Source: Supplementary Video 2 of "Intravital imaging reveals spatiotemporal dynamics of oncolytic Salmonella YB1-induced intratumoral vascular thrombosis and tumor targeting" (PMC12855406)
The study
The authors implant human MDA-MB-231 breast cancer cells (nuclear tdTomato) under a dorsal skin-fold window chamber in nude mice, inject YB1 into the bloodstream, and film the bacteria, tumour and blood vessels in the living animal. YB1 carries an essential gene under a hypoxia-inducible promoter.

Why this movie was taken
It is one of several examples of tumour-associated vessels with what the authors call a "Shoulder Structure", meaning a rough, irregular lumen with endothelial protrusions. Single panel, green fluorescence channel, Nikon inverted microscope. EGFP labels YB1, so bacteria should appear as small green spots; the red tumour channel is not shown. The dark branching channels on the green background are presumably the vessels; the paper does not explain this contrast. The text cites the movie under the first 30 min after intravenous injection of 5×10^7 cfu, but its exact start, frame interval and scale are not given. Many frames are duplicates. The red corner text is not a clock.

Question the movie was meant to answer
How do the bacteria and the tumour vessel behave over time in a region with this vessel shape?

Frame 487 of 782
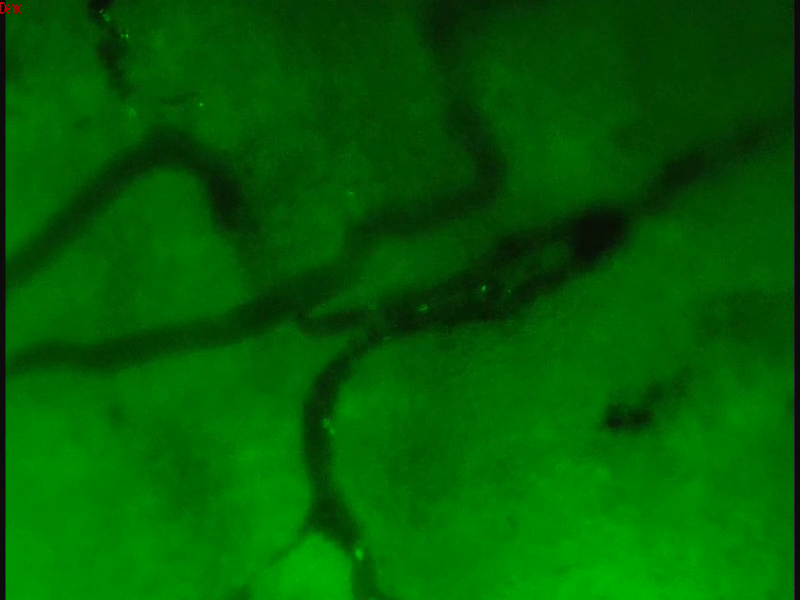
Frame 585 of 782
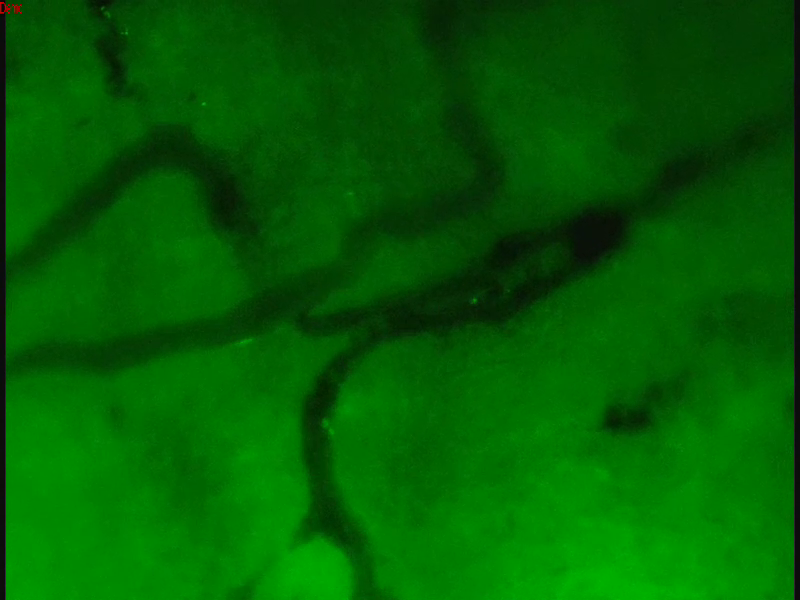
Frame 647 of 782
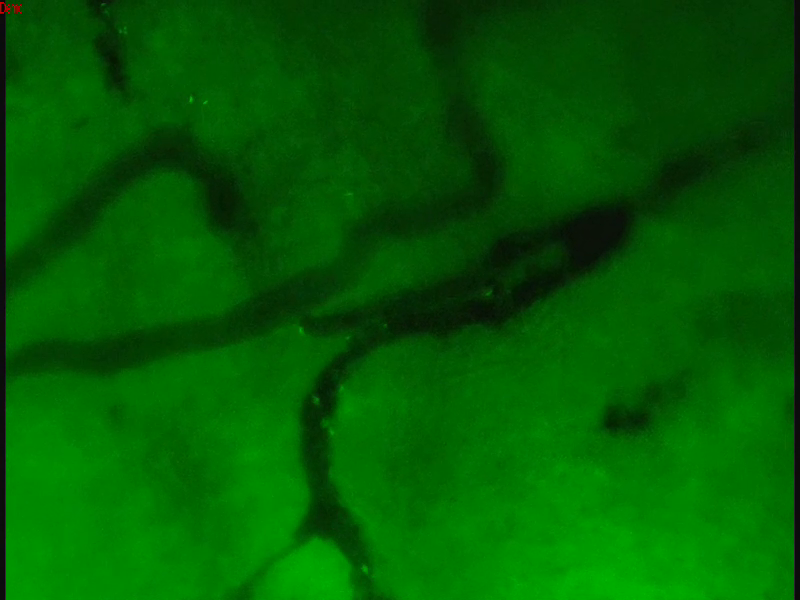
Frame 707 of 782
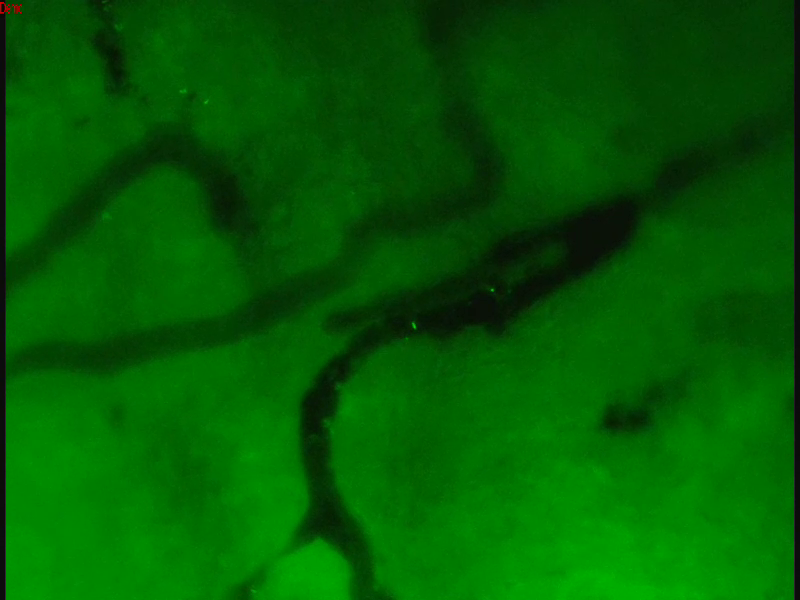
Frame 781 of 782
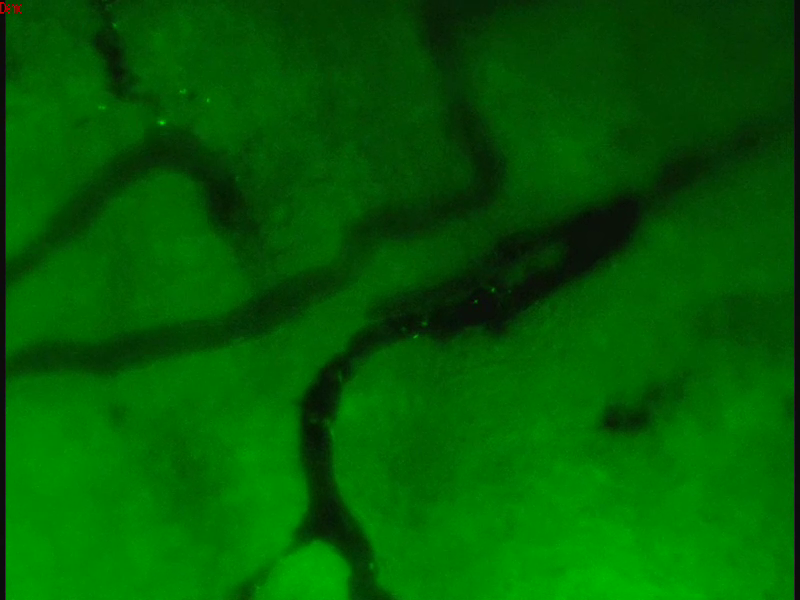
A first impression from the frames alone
The narrow limb empties at a nearly steady pace even after bacteria in the adjoining vessel have stopped. Seen: the limb's dark tip recedes toward the ragged segment in one direction from about 660. In the sampled close-ups its pace looks similar before and after 714, whereas YB1 in the curved branch slows almost to zero. The ragged segment beside it fills and darkens meanwhile. Inference: the retreat is not simply carried by the same decaying flow. Candidates are plasma creeping in from the large vessel, progressive closure of the limb by endothelium or mural cells, or slow withdrawal of a packed column into a wider space. This might be an acute disconnection of a vascular branch.

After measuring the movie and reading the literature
Side vessel keeps clearing after neighbouring flow stops
In one mouse tumour movie, the dark blood in a small side branch detaches from its parent vessel and draws back at a nearly steady pace while two bacteria in the neighbouring branch come almost to a halt; what fills the cleared branch is not shown, although a similarly cleared vessel in a second movie stayed open.

What is missing comes first. There is no plasma or vessel-wall label, no scale or clock, no measurement of flow at the right-hand exit and no tumour movie without bacteria. The one available test for plasma entering the cleared limb did not beat its controls. The cause and mechanism are therefore inferred.

Blood absorbs the green background, so vessels full of red cells look dark. A ragged tumour-vessel segment joins a curved branch and, through a narrow limb, a large neighbouring vessel. Late in the movie, flicker from moving cells is lost in the branch, limb and ragged segment but persists in the large vessel. The arrest is local.

The observation holds for this one limb. At about frame 670 it detaches from the large vessel, and its dark tip retreats toward the ragged segment until the end. Speed stays between 0.45 and 0.72 px per frame, with brief pauses. Two of two bacteria tracked in the adjoining branch slow to 0.07 px per frame after 714, when the tip averages 0.62, about eight times faster. Drift is negligible. The retreat is not paced by the flow carrying those bacteria.

What replaces the dark column is undecided in this movie. The cleared limb matches its flanks in brightness and shows no reliable traffic. It does not narrow before the front arrives, which argues against slow squeezing but not abrupt closure. The ragged segment darkens until about 740 and then levels off, perhaps at the display floor, and the limb root does not darken; neither gives support for continued packing.

Video 1 is the only similar case among five other movies, four of which I viewed only as sampled frames. Its side vessel clears toward a dark packed segment, refills once and clears again, but its front slows. Afterwards faint dark streaks travel in from the parent for hundreds of frames and slow near the plug, though not smoothly in every window. That vessel is open, so an open cleared lumen is supported in one of two.

I favour plasma drawn into a blocked segment, with red cells held at the block, at about 50% for the main limb; closure is next at 25%. Leak through the wall, clotting and any bacterial role are untested.

Figure 5A and Supplementary Figure 1 appear to show both cleared vessels without discussing them; Figures 6 and 8 were not opened as images. The text read reports thrombosis and occlusion only. The nearest other paper opened, PMC3608732, shows tumour-vessel shutdown without such a front in the passages read. Four narrow searches found no match.

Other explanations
1) Closure or collapse of the limb from its mouth: fits flank-level brightness and absent visible traffic; against it, width ahead of the front is constant and the one comparable vessel stays open, but abrupt closure at the front is not excluded. About 25%. 2) Bulk withdrawal of a coherent column by residual flow through the right-hand exit: exit flow not measured; column texture ahead of the front appears stationary, but the same dark maximum was present during normal flow, so that test is not decisive. About 17%. 3) Red-cell settling or aggregation in stagnant blood: could give a steady front; vessel tilt unknown; Video1's continuing inflow argues against it there. About 6%. 4) Drift, focus, brightness or splice artefact in the main movie: contradicted by stable neighbours. About 2%. The idea that the tip simply follows the bacteria's decaying flow is contradicted by the speeds; a shared pressure field is not.

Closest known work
PMC12855406 (opened in part): same data, reports occlusion; does not describe the clearing, its rate or its decoupling from the bacteria. PMC3608732 (opened, selected passages): nearest other paper opened; window-chamber imaging of electrochemotherapy with acute loss of tumour perfusion, raised permeability and constriction of surrounding vessels; differs in stimulus, and no retreating red-cell front appears in the passages read. Left as new: the clearing front continuing after bacteria in the adjoining branch stop (1 event), and continued slow inflow into a cleared open vessel (1 event). Listings only, not opened: PMC4425974 (capillary hydraulic conductivity), PMC9800738 and PMC8426228 (tumour-vessel imaging). From memory, not a test: Landis micro-occlusion, where red cells drift toward a blocked end as fluid filters out.

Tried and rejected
Drift or defocus as cause (contradicted). Texture tracking in the remaining column (not decisive: fixed dark maximum). Inward streaks in the cleared main limb (suggested in a check, did not beat flanking controls; dropped). Gradual narrowing ahead of the front (not found). Compaction at the limb root (not found). Video1 as a second steady front (it slows; frame 511 is black and tip tracking is noisy). Physical speed not attempted without scale or clock.

